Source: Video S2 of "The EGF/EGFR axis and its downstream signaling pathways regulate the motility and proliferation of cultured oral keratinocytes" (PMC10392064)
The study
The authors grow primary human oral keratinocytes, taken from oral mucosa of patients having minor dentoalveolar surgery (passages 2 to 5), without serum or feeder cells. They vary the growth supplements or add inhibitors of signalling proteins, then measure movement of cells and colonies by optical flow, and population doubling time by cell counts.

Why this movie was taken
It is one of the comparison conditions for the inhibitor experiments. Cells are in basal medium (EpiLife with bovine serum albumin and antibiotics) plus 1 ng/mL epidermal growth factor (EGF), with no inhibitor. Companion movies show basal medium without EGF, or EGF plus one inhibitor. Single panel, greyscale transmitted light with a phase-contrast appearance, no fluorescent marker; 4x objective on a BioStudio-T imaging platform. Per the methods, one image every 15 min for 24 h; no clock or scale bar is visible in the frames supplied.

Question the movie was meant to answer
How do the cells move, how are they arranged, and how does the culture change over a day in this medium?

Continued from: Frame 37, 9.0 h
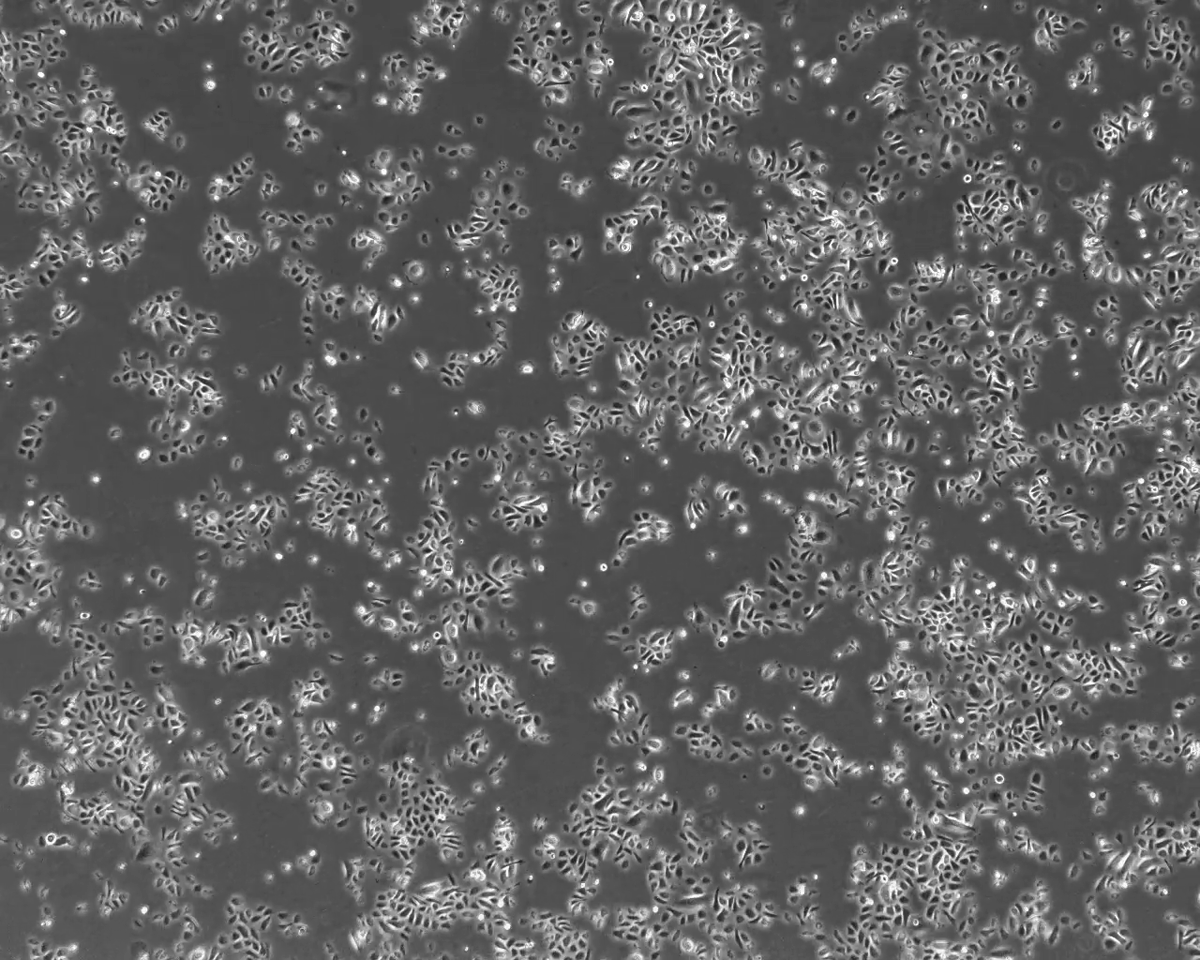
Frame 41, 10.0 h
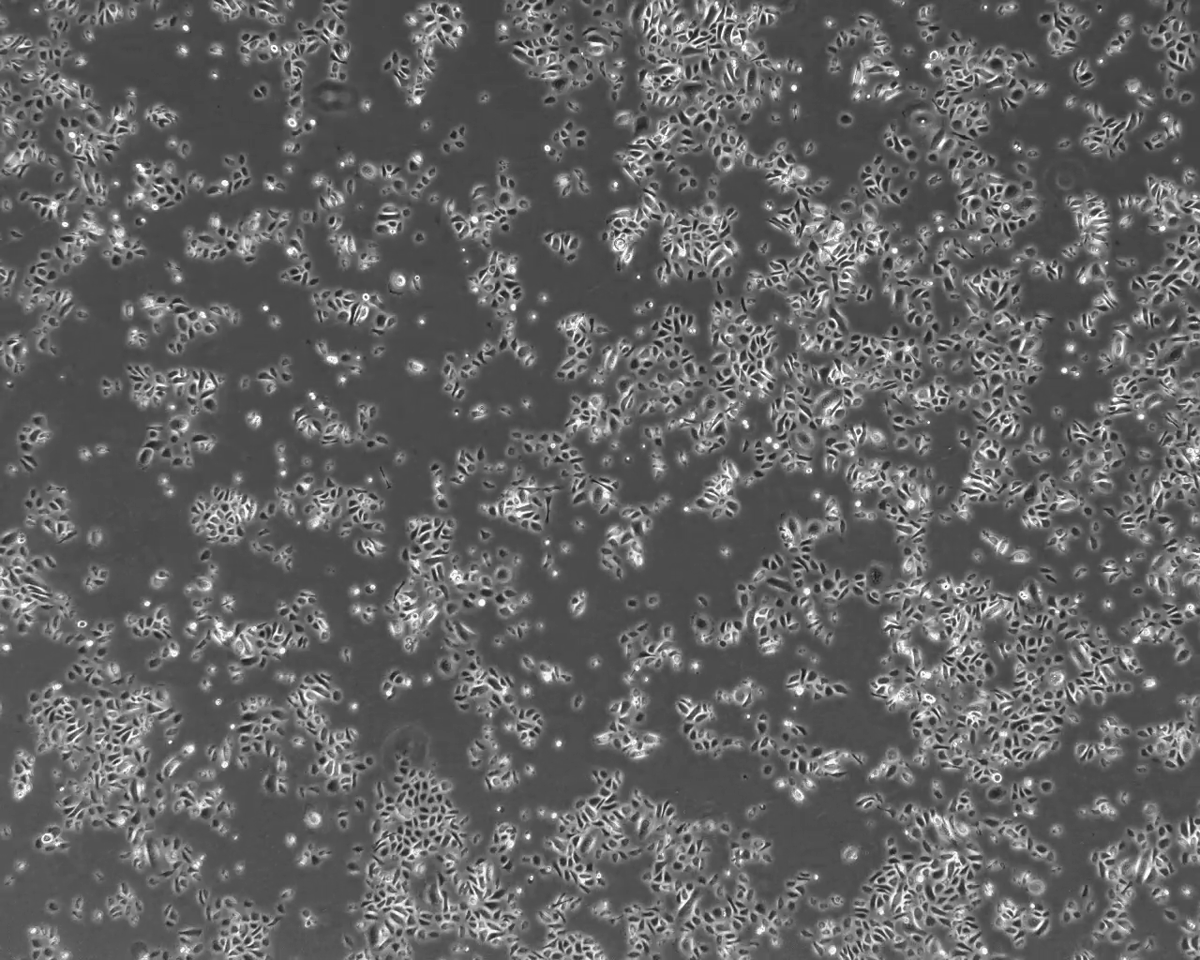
The keratinocytes redistribute within a crowded region, which stays an open network instead of closing into a sheet. As strands draw together and link, a small gap between two of them lengthens into a bare channel by 10.0 h, and an arc of cells tightens into a compact group that joins the strands above it. A narrow file continues to connect this region to the island below while bare substrate opens on one side. The culture gains only a few per cent more cells within the hour, so filling one place still tends to empty another. Crawling probably spreads the cells while cadherin adhesion and actomyosin pulling gather them.

Two large, flat keratinocytes hold their positions for the whole hour as smaller neighbours rearrange around them, supporting the earlier impression of a slow-moving subset. One has a dark, granular centre that looks more compact by the end, within a broad, thin margin of cytoplasm. Differentiation or senescence could explain such cells, and no marker distinguishes them. Strong substrate adhesion alone could also keep such broad cells in place.

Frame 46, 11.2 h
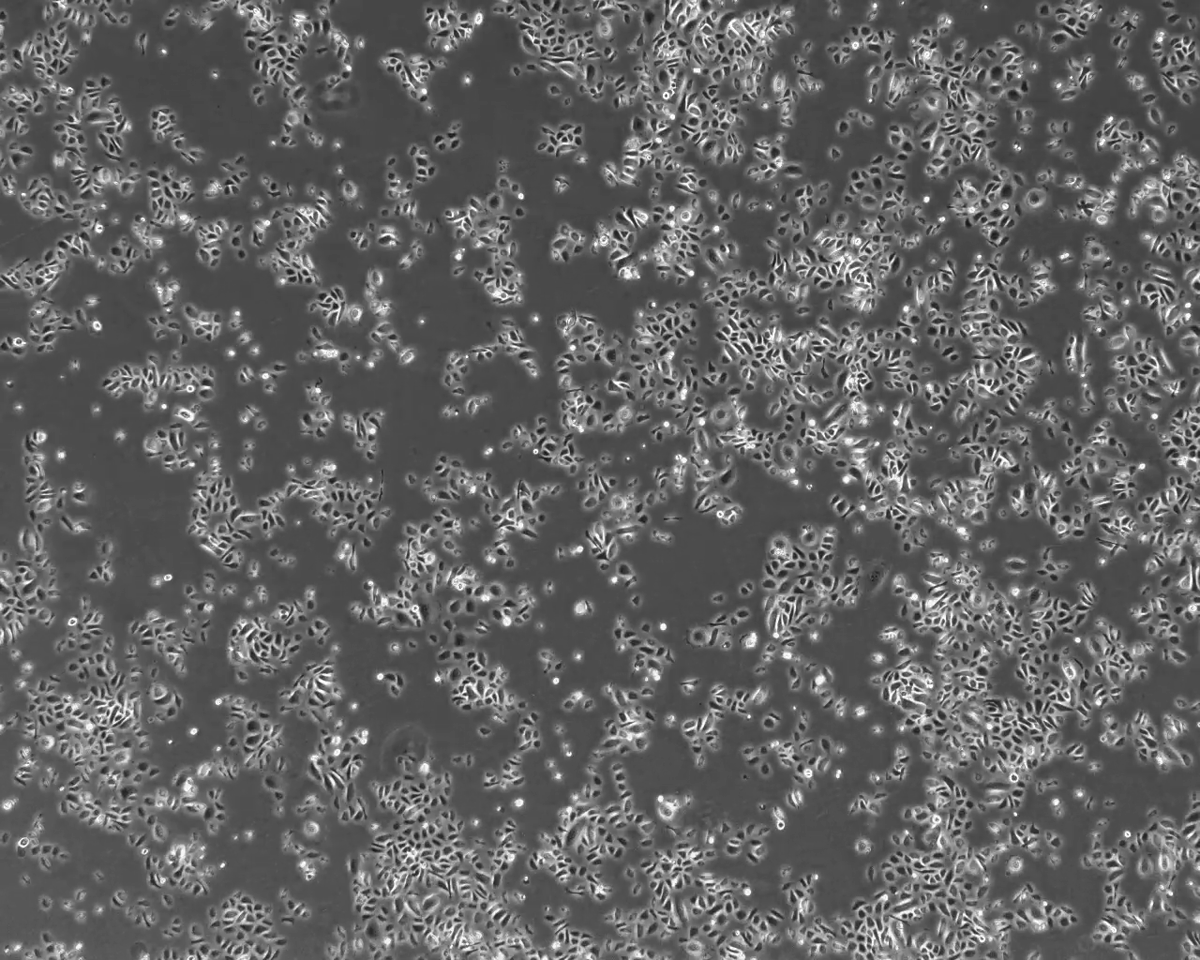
The keratinocytes move into one opening in the dense region while withdrawing from other substrate nearby. Cells on the bare channel's far side enter it from about 10.5 h, and by 11.2 h a short file of elongated cells divides it into narrower spaces. Meanwhile, the narrow file to the island below thins and largely breaks. Beside that island, a loose arc condenses into a compact group by about 10.8 h and remains compact, leaving wider bare substrate behind. Elsewhere, a rounded cluster opens into a chain and links with its neighbour.

Free edges probably let EGF-supported lamellipodia advance, while actomyosin tension through cadherin contacts gathers cells where pulling wins. These opposite outcomes in the same medium suggest that local contacts and crowding matter, though forces were not measured.

The keratinocyte with the dark, granular centre stays in place as neighbours move. It looks faint because it is spread very thin, with a broad pale margin around its centre, which fits a flat, firmly attached cell rather than residue and supports a slow-moving subset. Cells now cover just over half the field, so the population keeps rising gradually.

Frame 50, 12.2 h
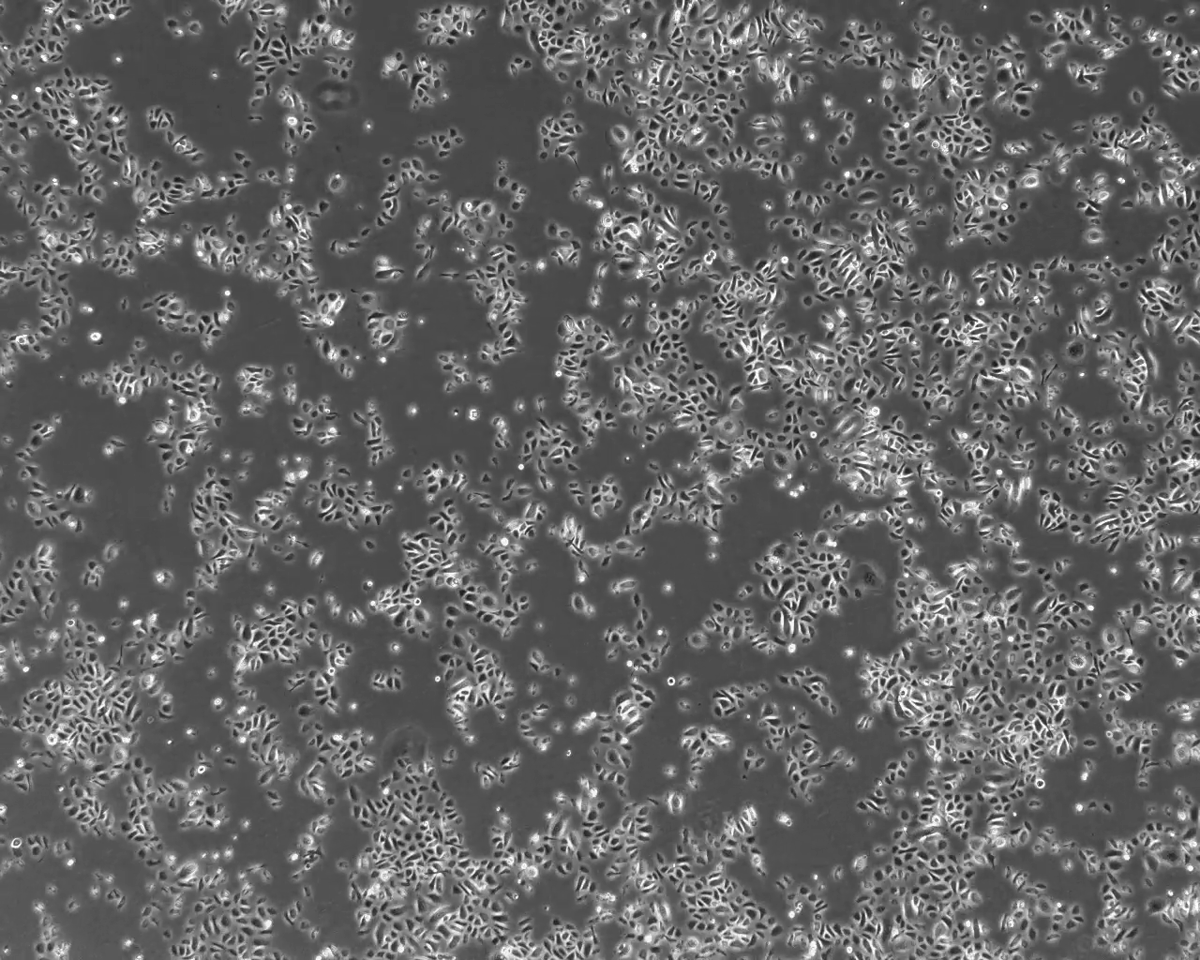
The keratinocytes shift their crowding point: by 12.0 to 12.2 h, a denser group of elongated cells has gathered along the lower edge of the dense region, where they were looser an hour before. A short file reaches from this edge into open substrate. Higher up, cells crossing the old channel reduce it to a small pocket, while a bare lane opens as the cell group beyond it compacts and pulls away. Filling and emptying so close together fit EGF-supported crawling competing with actomyosin pull through cadherin contacts, though neither was measured.

One large, flat keratinocyte with a clear outline barely moves while its neighbours rearrange around it. The cell with the granular centre also holds its place, its thin margin easier to see by 12.2 h, so both support a slow subset.

Nearby, a small rounded cell seen by about 11.8 h appears as a tight doublet at 12.2 h. That timing suits mitosis, although the daughters have not yet spread. Cells cover about 53% of the field against 37% at the start, a steady gain that division most simply explains.

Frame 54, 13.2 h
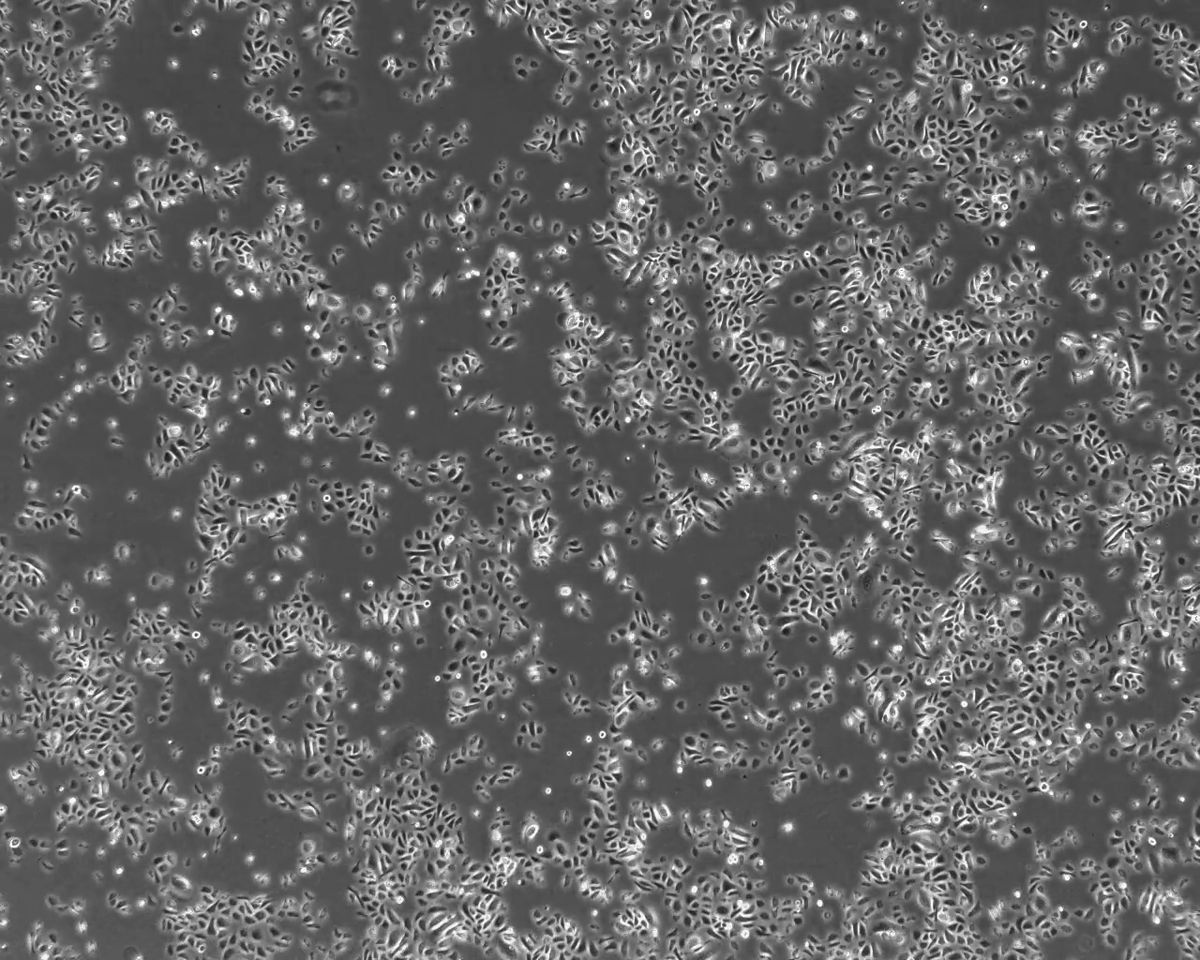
The keratinocytes tighten the crowded group at the lower edge of the dense region, then release it. Its elongated cells pack side by side by 12.5 to 12.8 h, and by 13.2 h gaps have opened between them, so crowding here lasts well under an hour. The file joining this edge to the group beyond breaks early. Meanwhile, the neighbouring island narrows its gap to another dense group, and a loose arc nearby condenses into a band as bare substrate opens above it. Inside the dense region, cells draw back around a small pocket, which enlarges. Actomyosin tension through cadherin contacts, opposed by EGF-supported crawling, could produce this cycle.

Two large, flat keratinocytes beside the bare area hardly shift, strengthening the case for a slow subset.

The earlier doublet stays paired to 12.8 h, and at 13.0 h two small, flattening cells lie in its place, as expected of separating daughters. Another cell in an open pocket stays rounded from 12.5 to 13.0 h, then splits into two equal rounded halves at 13.2 h, a good match for mitosis and cytokinesis. Divisions are therefore feeding a culture that now covers about 55% of the field.

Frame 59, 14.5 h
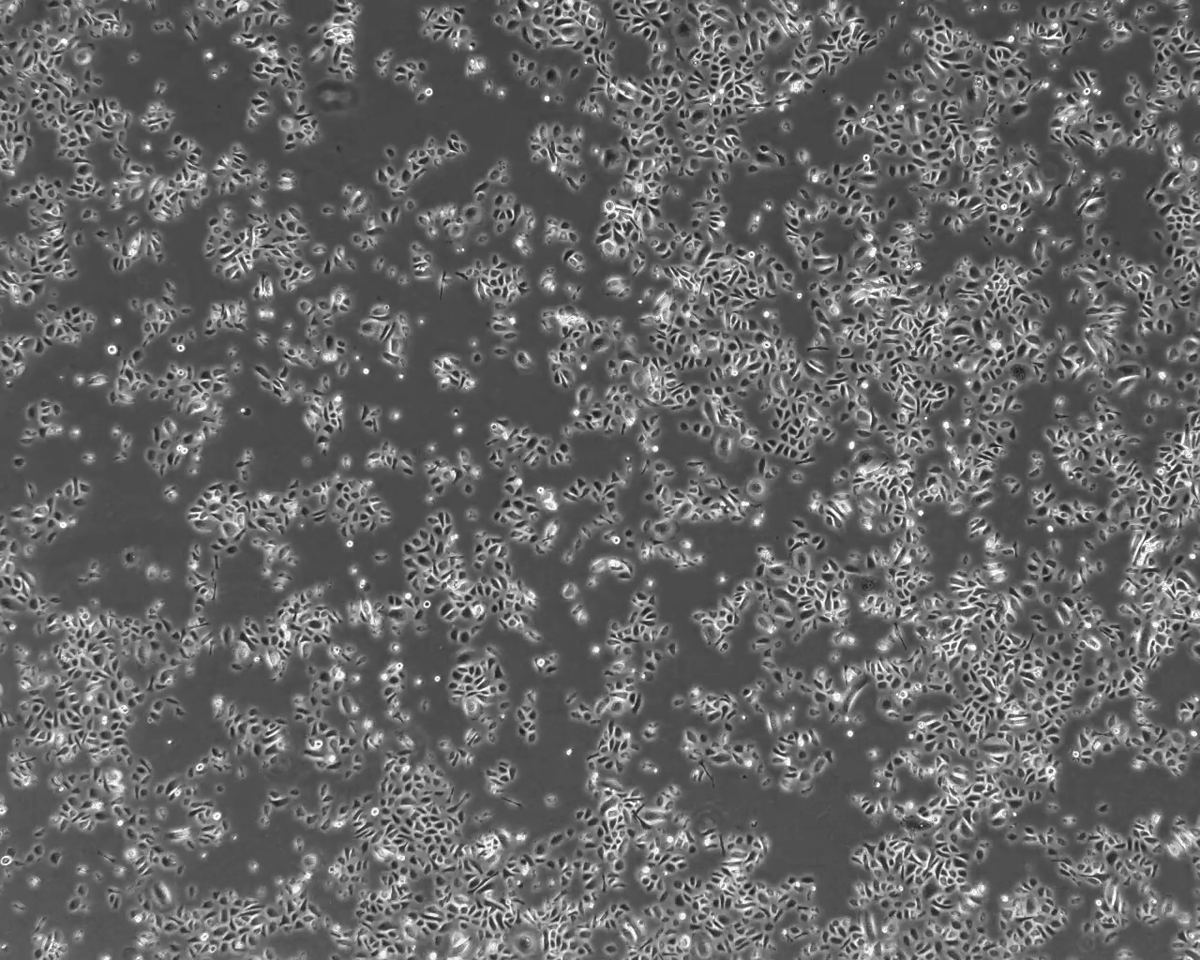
The keratinocytes break up a large opening from its edges while opening space elsewhere. Along the dense region's lower edge, the compact, elongated cells stretch into a file that reaches back toward the main mass by 13.5 to 13.8 h. The file then loosens into small groups, and by 14.5 h these are partly cut off from the mass by a bare lane. From the other side, the island's cells spread outward, so the open substrate narrows. The packed, side-by-side group next to it also disperses, as earlier crowded groups did. Inside the dense region, channels fill unevenly and a small pocket remains.

Elsewhere, scattered cells gather into a compact, rounded cluster by 14.5 h, probably through cadherin adhesion and actomyosin pull, while EGF-supported crawling probably drives the spreading.

A large, flat keratinocyte at the island's tip stays in place throughout as smaller cells rearrange around it, again supporting a slow subset. At the site of the 13.2 h doublet, one rounded half lies against flattened cells at 13.5 h and only spread cells remain by 13.8 h, as expected if the daughters re-attach, although neighbours crowd in. Cover reaches about 57%, so growth continues alongside redistribution.

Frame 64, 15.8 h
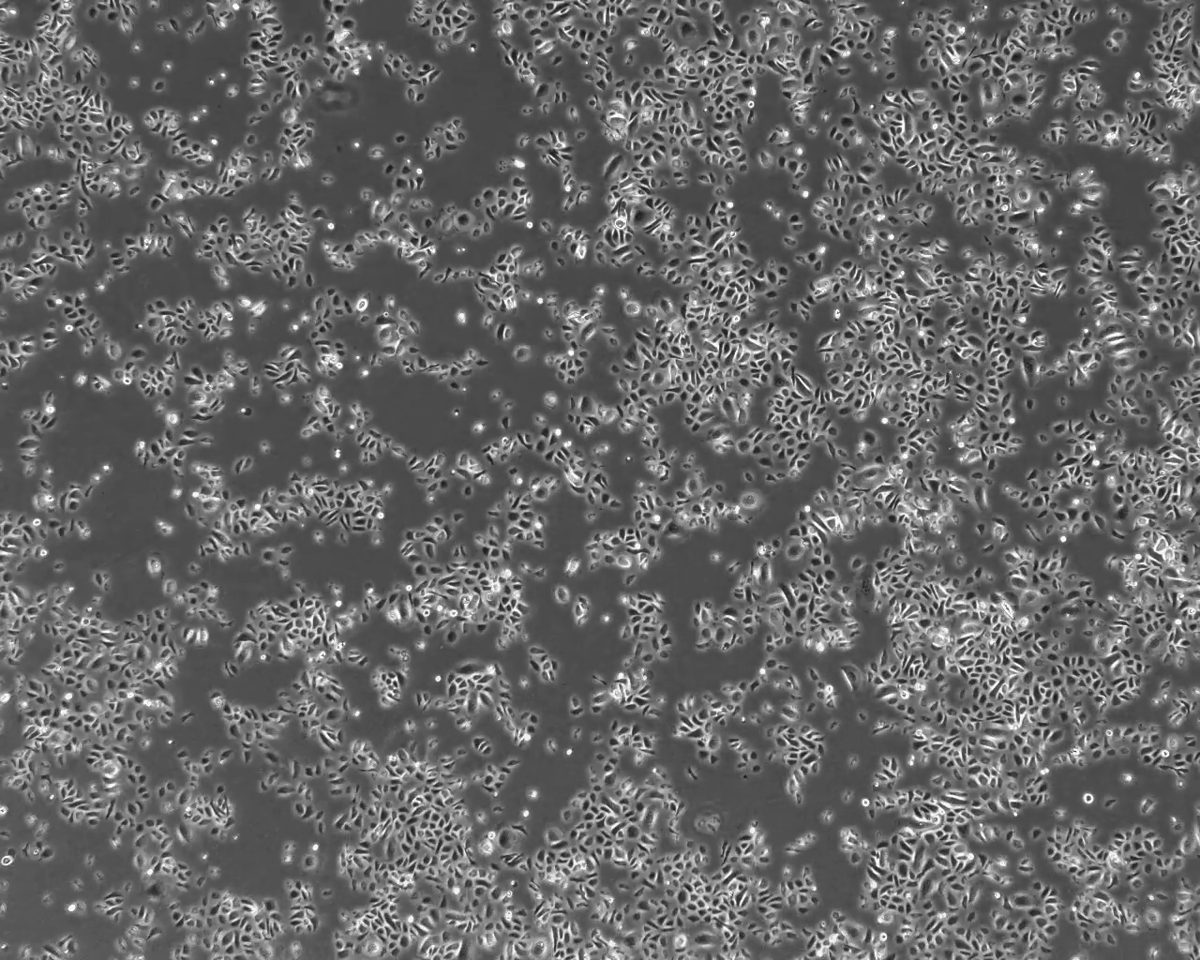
The keratinocytes swap one opening for another: cells of the dense region draw together into a broad, tightly packed island by 15.2 to 15.8 h, while a narrow gap along its lower edge widens into a diagonal bare lane. Elongated cells stack side by side across the lane, most clearly around 15.2 to 15.5 h, and begin to loosen by 15.8 h. A pocket inside the dense region stays open. Elsewhere, a compact, rounded cluster holds until about 15.0 h, then opens into an arc. Cadherin adhesion and actomyosin pull probably compact the groups, and EGF-supported crawling probably lets them spread again.

A large, flat keratinocyte beside the lane barely shifts as smaller neighbours come and go, again supporting a slow subset.

A cell in the open pocket rounds up at about 14.8 h, stays a compact ball from 15.0 to 15.5 h and elongates into two unequal lobes at 15.8 h. Division is the likeliest reading, though blebbing is not excluded. After nearly 16 h, cells cover about 59% of the field against 37% at the start, so the population has clearly grown while bare areas persist.

